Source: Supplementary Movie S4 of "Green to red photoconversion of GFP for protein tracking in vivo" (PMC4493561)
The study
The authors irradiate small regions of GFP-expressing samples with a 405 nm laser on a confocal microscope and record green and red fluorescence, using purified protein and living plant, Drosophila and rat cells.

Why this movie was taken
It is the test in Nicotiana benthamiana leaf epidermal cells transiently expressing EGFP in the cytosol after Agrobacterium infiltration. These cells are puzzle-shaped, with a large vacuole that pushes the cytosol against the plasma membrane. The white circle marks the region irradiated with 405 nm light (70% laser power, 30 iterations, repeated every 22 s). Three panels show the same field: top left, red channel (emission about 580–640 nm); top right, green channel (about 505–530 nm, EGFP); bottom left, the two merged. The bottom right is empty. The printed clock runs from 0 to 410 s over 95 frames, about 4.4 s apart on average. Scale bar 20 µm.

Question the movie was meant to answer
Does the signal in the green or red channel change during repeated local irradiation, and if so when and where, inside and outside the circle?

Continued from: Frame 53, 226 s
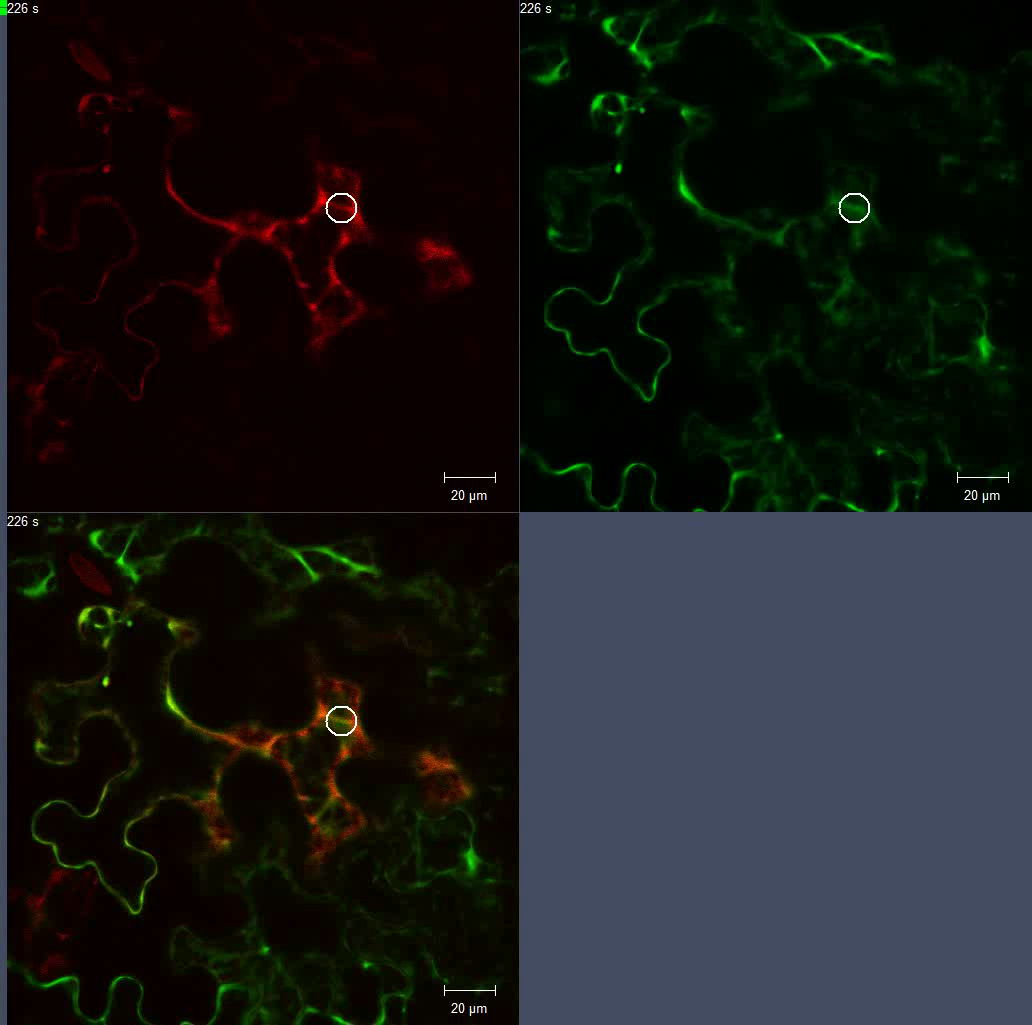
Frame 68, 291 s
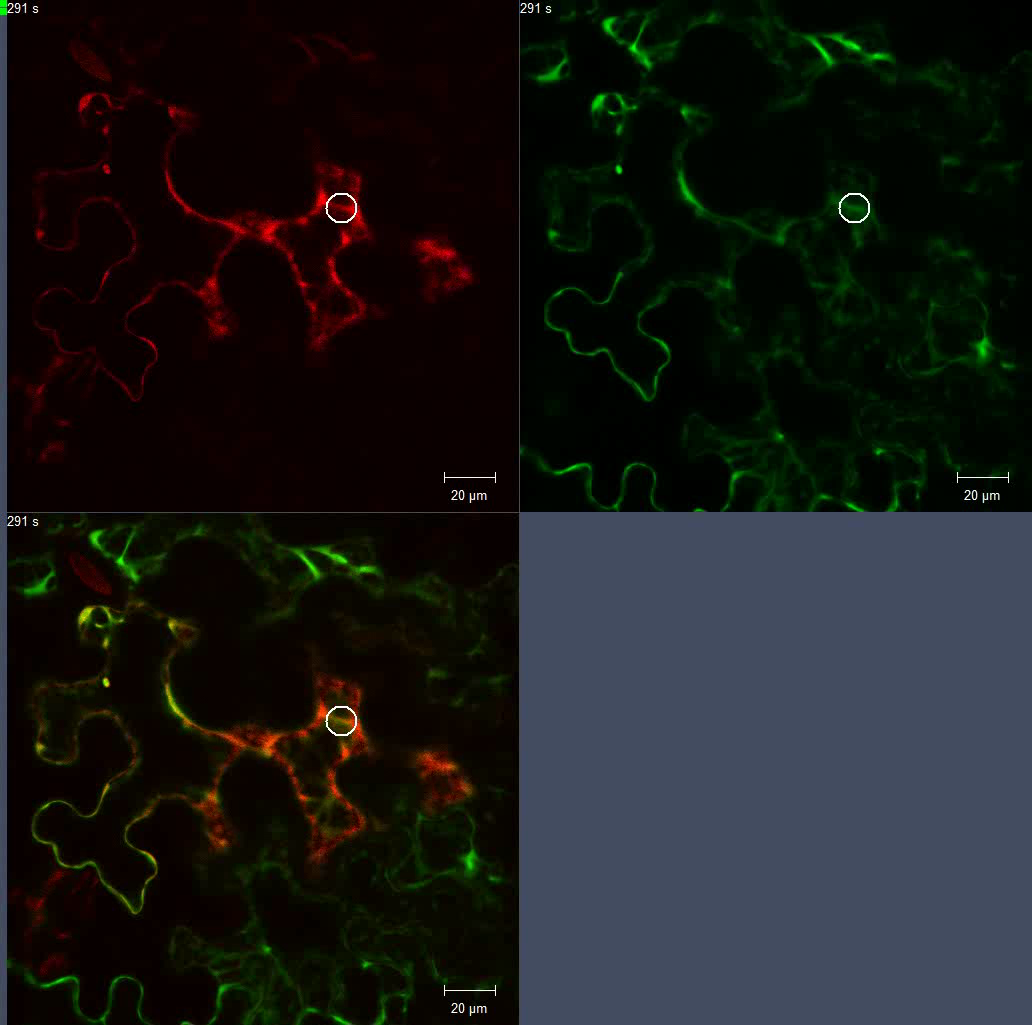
The irradiated cell is still adding red-emitting EGFP, and the largest relative gain is now far from the target. Red emission jumps around the circle between 269 and 275 s, probably the thirteenth pulse, but by only about half as much as two pulses earlier. At 291 s, the same point in the pulse cycle as the 226 s frame, the cytosol near the target is only moderately redder, while the distant lobed outline is clearly redder. There, EGFP and its red form now overlap along nearly the whole outline, so mixing is making the cytosol's composition more even.

Normal EGFP emission keeps falling near the target and in the meshwork below it, to a little over half its starting level. The lobed outline has lost only about as much as the non-irradiated lower-edge cells, so fading from imaging or focus could account for its loss. Conversion and bleaching may therefore be shrinking the local supply for later pulses faster than mixing replaces it.

The faint red on strands of the EGFP-bright cell above has strengthened slightly, without visible steps at the pulses. Slow plasmodesmal transfer could explain it, but so could stray 405 nm light or overlap. Lower-edge cells remain free of red and the spindle-shaped body has not brightened, so detection has not increased.

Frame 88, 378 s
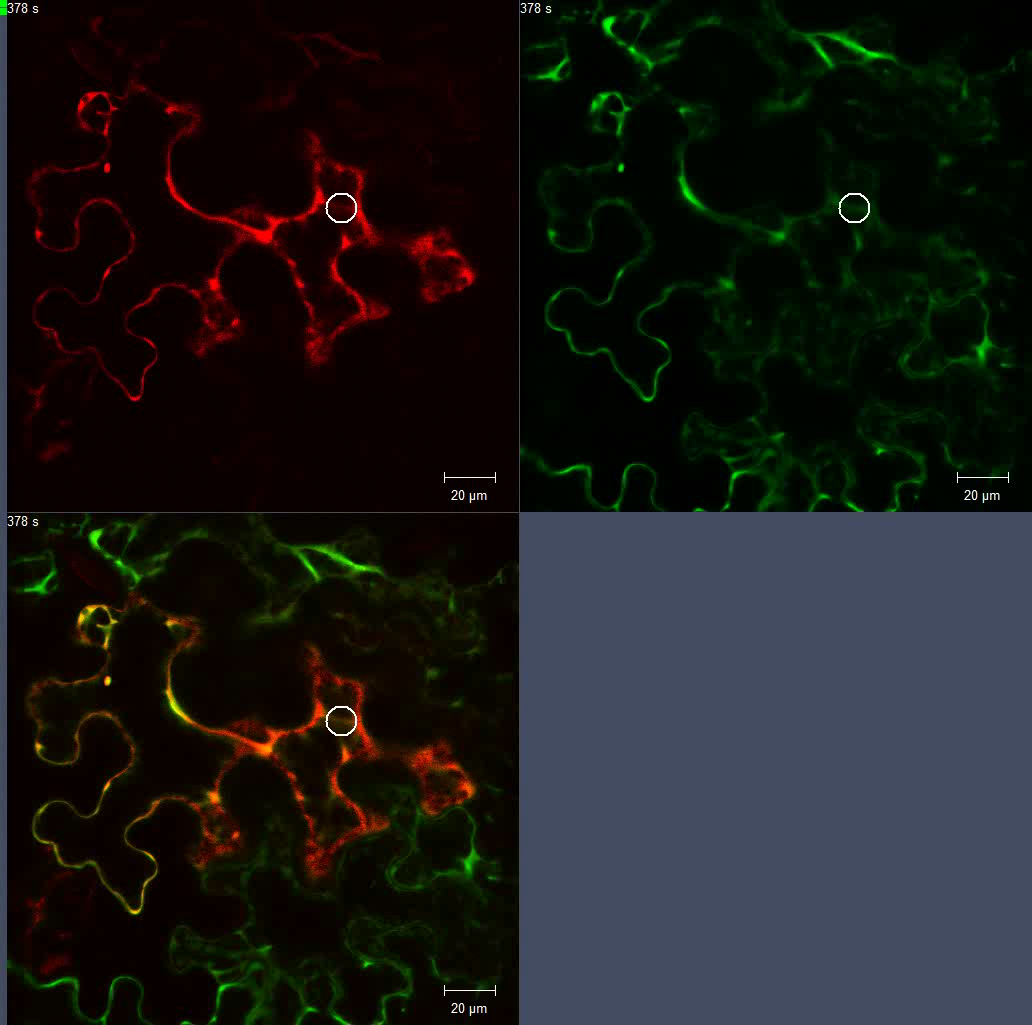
The irradiated cell's distant cytosol is still gaining red-emitting EGFP, while the target itself has lost it. At the same point in the pulse cycle as 291 s, about four pulses later, the lobed outline, small ring and separate patch are all redder, so converted protein keeps reaching them. Their EGFP has slipped a little in the outline and ring, but lower-edge cells have slipped too, so only part of that loss can be exchange with the target.

Inside the circle, red and normal EGFP emission have both fallen by nearly half since 291 s, while nearby cytosol has sharpened into bright rims around vacuole-filled spaces and a neighbour shows a fuller outline. A joint loss of both signals suggests that cytosol has left the optical section there, through a focus shift or its own movement, although destruction of both forms by light could add to it. The weak response to each pulse over these cycles therefore cannot be read simply as EGFP being used up. The spindle-shaped body, with no EGFP, has also faded strongly, which supports a focus shift and ends its use as a reference.

Red in strands of the EGFP-bright cell above is now clearer, while lower-edge cells still lack it. Slow plasmodesmal transfer is more plausible, though overlap from the irradiated cell and stray light are not excluded.

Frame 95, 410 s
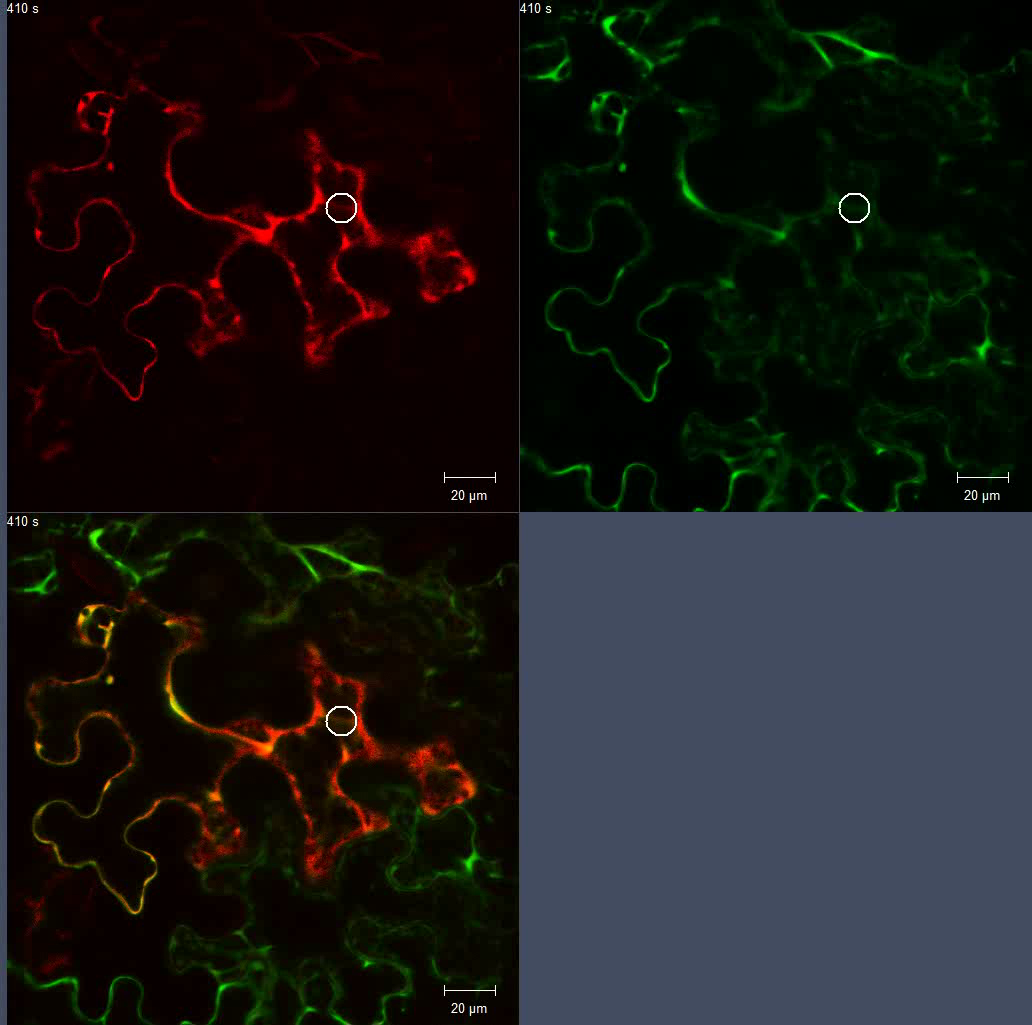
The irradiated cell shows little further response around the target. The clock rhythm places another pulse between 400 and 406 s, probably the nineteenth, yet red emission there rises only marginally, unlike the sharp early jumps. Normal EGFP emission in the circle is now only about a quarter of its starting level, so a shortage of unconverted protein is one explanation. The other is that little cytosol remains in the optical section inside the circle, where red is also well below its earlier peak while the rims beside it stay bright. Conversion may still be going on above or below this plane. Display saturation is not the reason, because signal inside the circle is far from the limit.

The distant lobed outline gains slightly more red and loses slightly more EGFP. In the small ring, both forms have fallen since 378 s, an inner strand has been rearranged and a nearby cytosolic bead has shifted slightly and dimmed. Such movement fits active cytosolic remodelling, though a small focus change could contribute.

Faint red persists in the cell above without clearly increasing, so plasmodesmal transfer remains unproven. Lower-edge cells stay EGFP-positive without red, so the strong response remains confined to cytosol connected with the target.

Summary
The irradiated leaf cell carries soluble EGFP in a thin cytosol pressed outward by its vacuole, so protein altered at one spot can travel through the whole connected layer. At 0–8 s, EGFP filled this cytosol without detectable red signal. Red emission appeared around the target by 14 s, then weakened as it spread by 18–22 s, probably through diffusion and streaming. Repeated rises, about 22 s apart, rebuilt the local red pool faster than it dispersed. By 95 s red traced cytosol about 65 µm away, by 161 s about 100 µm, and by 226 s the entire distant lobed outline. Meanwhile, normal EGFP emission fell, most strongly near the target, consistent with conversion plus bleaching and incomplete resupply. By 378–410 s, pulses added little visible red and both forms had dimmed inside the circle, probably because cytosol had partly left the optical section there as well as because EGFP was depleted. EGFP-positive cells along the lower edge never reddened, so the strong response stayed within connected cytosol.

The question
Yes, both signals change. Red emission appears at and around the circle between 8 and 14 s, jumps with repeated pulses, and spreads through connected cytosol by 95–226 s. Inside the circle it peaks at about 230–275 s and then falls by roughly half, while cytosol elsewhere in the cell keeps reddening. The kymograph across a strand beside the target shows sustained accumulation. EGFP emission dips after each pulse and recovers within a few scans, but distant cells dip too, so most of that dip is an imaging effect. The lasting loss is local: before each pulse, EGFP in the circle stands at about 80% of its start by 95 s and 55% by 291 s, and it is about a quarter by 410 s, against about 95%, 87% and 80% in lower-edge cells. The movie answers clearly for red and partly for green, because a late focus shift probably adds to the dimming. Red conversion of EGFP is strongly supported, but its chemistry and the shares of conversion and bleaching remain unresolved. In purified EGFP, photo-oxidation and light under low oxygen yield different red forms (PMC7405548).

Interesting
First, the directly irradiated patch is less red than adjoining cytosol for the EGFP it shows, already at 14–95 s. In this study's purified EGFP the irradiated circle is the reddest place, which argues against simple destruction of the red product by light. Red also fades in the patch as fast as around it, which argues against a closed compartment. EGFP lying above or below the converted cytosol could explain it, with low confidence. After about 310 s the comparison is unsafe, because both signals leave the circle. Z-stacks with a nuclear marker and fast imaging after one pulse would test this.

Second, the distant outline still has far more EGFP relative to red than cytosol near the target at 410 s. Diffusion over 100 µm probably takes minutes, and narrow cytosolic routes may slow mixing further. In other *N. benthamiana* cells, an inert cytosolic flow tracer moves at about 1 µm per second on average (PMC4591342), so streaming could also matter on this scale. I am fairly confident in the gradient, less in the cause. Stopping the pulses and tracking equalisation, with and without an actin inhibitor, would test streaming's role.

Third, faint red marks strands of the cell above by 226 s and strengthens later. This could be plasmodesmal transfer, but confidence is low. Stray 405 nm light or overlapping cytosol could also explain it, and a focus shift complicates the later rise. The abrupt strengthening of a faint kymograph band around frame 72 is no evidence of timing, because it coincides with a refresh of the compressed video. Z-stacks with a membrane marker, and induced callose closure, would separate transfer from overlap.

